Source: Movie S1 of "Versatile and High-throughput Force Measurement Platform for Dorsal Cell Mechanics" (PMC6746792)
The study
The authors attach coated micron-sized particles to the dorsal (upper) surface of cultured cells in a microfluidic channel, push on them with fluid from a syringe pump, and track the particles to measure cell mechanics.

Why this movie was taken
It is the representative movie for the dorsal traction force measurement. The cells are MDA-MB-231 human breast carcinoma cells. The particle is a 2.8-µm Dynabead coated with CD80, which binds CTLA4 on the cell surface. Imaging is time-lapse bright-field with a 10X objective, with no fluorescent marker; the bead is the dark dot on a grey background. The measurement uses a constant low flow of 10 µl/min (maximal drag force on the particle about 14 pN). The pink arrow, pointing down, shows the flow direction. Single panel; frames are 10 s apart and the printed clock runs from 0 to 300 sec. No scale bar is visible in the frames seen; the bead diameter is 2.8 µm.

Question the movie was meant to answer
Under a steady low flow, does a bead bound to the cell surface change position over 5 min, and if so how far, how steadily and in which direction relative to the flow?

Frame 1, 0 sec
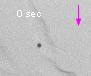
An MDA-MB-231 breast carcinoma cell carries a single 2.8-µm bead on its dorsal membrane, held by CD80 on the bead binding CTLA4 on the cell. In other adherent cells, the membrane lies over an actomyosin cortex, and actin assembling near the leading edge while myosin II pulls it inward drives a rearward flow. Receptors coupled to that actin, directly or through the crowded membrane, can carry a bead along. CTLA4 is best known as a T-cell receptor that is rapidly internalised by clathrin; how firmly it grips actin in this carcinoma cell is unknown here, though a bead can cluster many receptors and so strengthen coupling.

The steady flow pushes the bead with at most about 14 pN. A bead held only by freely diffusing receptors should wander and drift downstream, one tethered to a static cortex should stay near one place, and one coupled to moving actin could travel steadily, even against the flow.

At time zero the bead is a compact, in-focus dot, and faint curved, dark contours beside it are probably the thin cell's margin, visible only by weak refraction. Neither actin nor receptors are visible, and one frame cannot show whether the bead is moving, so this position is the reference.

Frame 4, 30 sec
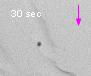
The bead has ended up upstream of its starting point, so something in the cell is probably holding or pulling it against drag. It first slips downstream by about a quarter of its diameter by 10 s, then moves back upstream about 1.8 µm by 30 s, for a net shift of about two fifths of its diameter, or 1.1 µm, with almost no sideways drift. The nearby cell contours stay essentially in place, so whole-cell movement or stage drift is unlikely to explain this.

Flow cannot push the bead upstream, and one held only by freely diffusing receptors should have been swept downstream under even a few piconewtons. The early slip could reflect slack, weak coupling between receptors and cortex, or the cell surface yielding to the load, and the reversal may mark engagement with moving actin. An elastic tether remains possible: a bead on a cell in the same study's loading test crept downstream, then sprang back about 3 µm within a minute, presumably as load was reduced. Continued upstream travel would favour active transport.

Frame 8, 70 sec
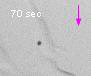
The cell is probably still pulling the bead through its receptors, because the bead creeps further upstream against a steady load. It advances in small steps from 30 to 60 s, then barely moves by 70 s. This adds about a third of its diameter, roughly 0.85 µm, with little sideways drift, while the nearby cell contours hold their general position.

With no new downstream slip, the coupling appears to be holding. The bead is now about 2 µm upstream of where it began, so more than its first slip has been recovered, which favours a moving anchor. The steps shrink toward a stop, however, and an elastic link relaxing to a fixed site would do the same. The average, near 1.3 µm/min, lies within the 0.05 to 2.5 µm/min reported for lamellar actin flow in other cells (PMC2535565). Cortical actin flow is therefore a plausible source, whether drawn by myosin II or pushed by polymerisation at the edge, which dominates bead transport on fibroblast lamellipodia (PMC5299216); neither is visible here.

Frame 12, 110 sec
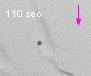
The cell now holds the bead almost stationary, so its receptors are still anchored against the flow but no longer carry it noticeably upstream. By 80 s the bead gives back about a tenth of its diameter, a small slip close to the detection limit, and it regains this by 110 s, so the interval ends where it began. At the earlier average of about 1.3 µm/min it would have gone another 0.85 µm, roughly a third of its diameter, which should have been visible.

This weakens the earlier case for a steadily moving anchor: the first upstream travel could instead have been an elastic link settling toward a fixed cortical site. The cortex beneath may also have stopped flowing for now, or actin may be slipping past receptors whose grip just balances the drag. The load is probably too small to stall the whole actomyosin network. Because the bead does not go on drifting downstream, freely diffusing receptors remain an unlikely sole attachment. Renewed upstream travel would point to intermittent coupling or intermittent cortical flow; a lasting hold would favour a static tether.

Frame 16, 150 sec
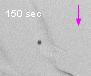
The cell has started hauling the bead upstream again, so its receptors are probably re-engaged with moving cortex after the pause. The bead advances against the flow from 110 to 130 s, then slows to changes near the detection limit by 150 s. This adds about a fifth of its diameter, roughly 0.6 µm, or about 0.9 µm/min on average, with negligible sideways drift. The notch in its outline at 150 s looks like compression, so the last step is uncertain.

This weakens my earlier suggestion of an elastic link settling onto a fixed site: after resting, such a link should not resume travel in the same direction under constant drag. Intermittent grip on a steady actin flow, or actin flow that itself pauses, fits better. The movie cannot separate these, because actin is unlabelled. The dark margin downstream of the bead creeps slightly downstream, not upstream with it, so local cortical transport remains likelier than whole-cell movement.

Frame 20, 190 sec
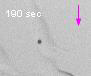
The cell keeps drawing the bead upstream, which fits receptors riding on a moving cortex better than a fixed tether. The bead barely moves from 150 to 160 s, then creeps against the flow to 190 s, adding about a quarter of its diameter, roughly 0.7 µm, with no clear sideways drift. That averages about 1 µm/min, much like the previous advance, and brings the total to roughly 3.2 µm.

Drag under constant flow does not grow as the bead travels, unlike the pull of a spring-like trap, so the cell meets no rising load that would stall it. A few myosin motors could overcome such a force, though only the bead's motion is seen, not its source. Single steps are small, but the bead has now stood nearly still twice, from 60 to 100 s and again from 130 to 160 s, each time before moving on upstream, so the cell's pull does look intermittent. The margins show no matching upstream shift, and those downstream and to the side creep slightly away from the bead, so local transport remains likelier than whole-cell movement.

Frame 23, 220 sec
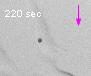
The cell is now pulling the bead upstream about twice as fast, probably because its receptors slip less on moving actin or because the cortex beneath flows faster. The bead barely shifts from 190 to 200 s, then moves clearly against the flow to 220 s. This adds nearly two fifths of its diameter, roughly 1.1 µm at 2.1 µm/min, bringing the total to about 4.3 µm, or one and a half bead diameters.

An elastic link relaxing toward a fixed site should slow down, so this late acceleration strengthens the case for active transport. It also means the roughly 1 µm/min averages in earlier notes were not a fixed transport speed. The nearby margins do not advance with the bead. By 220 s the bead has also moved about a tenth of its diameter sideways, toward the nearest faint contour; if it persists, the local pull may be turning, but one step could be tracking noise.

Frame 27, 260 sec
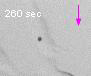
The cell's pull on the bead comes as a burst and then fades, as if moving cortex gripped the receptors firmly and then stopped or lost its hold. The bead moves about 0.85 µm upstream from 220 to 230 s, its fastest step since the recovery from the first slip, creeps until 250 s, then holds still to 260 s. This adds roughly 1.3 µm, for a total near 5.6 µm, or about two diameters.

The fast phase beginning after 200 s therefore lasted only about 30 s, averaging near 3.6 µm/min, so the earlier doubling in speed was a transient. That is faster than the slow lamellar flow reported elsewhere and closer to the fast flow of lamellipodia (PMC2535565). With steady drag, a change in cortical flow or receptor coupling is the likelier cause. The slowing alone could be elastic recoil, but the repeated net advances still favour a moving anchor. The bead does not slide back at rest, so attachment persists. The sideways shift has not grown, which weakens my suggestion that the pull was turning.

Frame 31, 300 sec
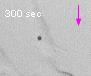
The cell pulls the bead upstream once more and then holds it, so cortex and receptors again seem to engage and then stall or slip. The bead advances about a quarter of its diameter, roughly 0.6 µm or 1.9 µm/min, from 260 to 280 s, then stays nearly put to 300 s, while part of its earlier sideways offset is lost. The stop I reported at 260 s was therefore brief, not a lasting loss of grip.

Over 5 min the cell has carried the bead about 6.3 µm against the flow, a little over two bead diameters at about 1.3 µm/min, unevenly and almost straight. No margin follows it: those downstream and to one side have crept about 1 to 1.5 µm away from it, the nearest one slightly to the other side. These opposed shifts rule out stage drift and could mean slow spreading. Flow cannot supply this work, so active transport is the best reading, probably by cortical actin flow; directed membrane flow remains possible. Inhibiting myosin or actin would test this; the movie cannot.

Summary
The MDA-MB-231 cell holds a CD80-coated bead through CTLA4 on its dorsal membrane and moves it against a drag of at most about 14 pN. The likely engine is the actin cortex: in other adherent cells, cortical actin flows inward from the edge, pushed by polymerisation and pulled by myosin II, and carries coupled receptors with it. Here only the bead's motion is visible.

After a downstream slip of about 0.7 µm by 10 s, the cell draws the bead upstream to about 2 µm beyond its start by 60 s, then holds it nearly still to 100 s. It advances again to 130 s, pauses to 160 s, and reaches about 3.2 µm by 190 s. Between 200 and 230 s transport speeds up to about 3.6 µm/min, then fades; another advance from 260 to 280 s ends in a near-hold to 300 s. Intermittent receptor grip or varying cortical flow could explain this rhythm. In the same study's loading test, another bead recoiled with steadily falling speed, presumably as load was reduced, and did not get back to its start. Here travel resumes after rests, later accelerates and runs far past the start, so a moving anchor is likelier than an elastic link relaxing toward a fixed site.

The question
Yes: the cell moves the bead about 6.3 µm upstream in 5 min, a little over two bead diameters, at about 1.3 µm/min and almost straight against the flow. The travel is unsteady, and sideways drift mostly stays within about a fifth of a diameter, ending near a tenth. The frames at 0, 70, 150, 220 and 300 s show the progression. Distances are scaled from the bead's diameter, so they are good to perhaps 10 to 15%.

For this one bead, the movie answers direction and net distance clearly. It also shows that the motion is unsteady, although the smallest 10 s steps are near the detection limit. It does not identify the motor or measure the cell's maximum force, because the bead was not stalled by increasing load.

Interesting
First, transport alternates between advance and hold. This could mean a receptor–actin clutch that engages and slips, or pulsed cortical flow. I am fairly confident about the halts at 60 to 100 s and 130 to 160 s, less so about shorter ones. Imaging labelled actin beside the bead at higher magnification would separate these. Blebbistatin would test dependence on myosin II and low-dose latrunculin dependence on polymerisation; on fibroblast lamellipodia, bead transport depended mainly on polymerisation (PMC5299216).

Second, the path runs almost exactly opposite the flow. The cell may sense shear and orient its transport, or its inward cortical flow may simply point that way. One bead cannot distinguish these. Reversing or rotating the flow, and tracking beads at several sites per cell, would.

Third, the faint margins creep away from the bead throughout the movie: about 1 µm or a little more for those downstream and to one side, less for the nearest one. If they bound one cell, it may be spreading slowly, with its downstream edge advancing while dorsal cortex moves the other way, as in retrograde flow. My confidence is low because the contours are faint and their ownership is unclear. Phase contrast or a membrane label, with and without flow, would test it.

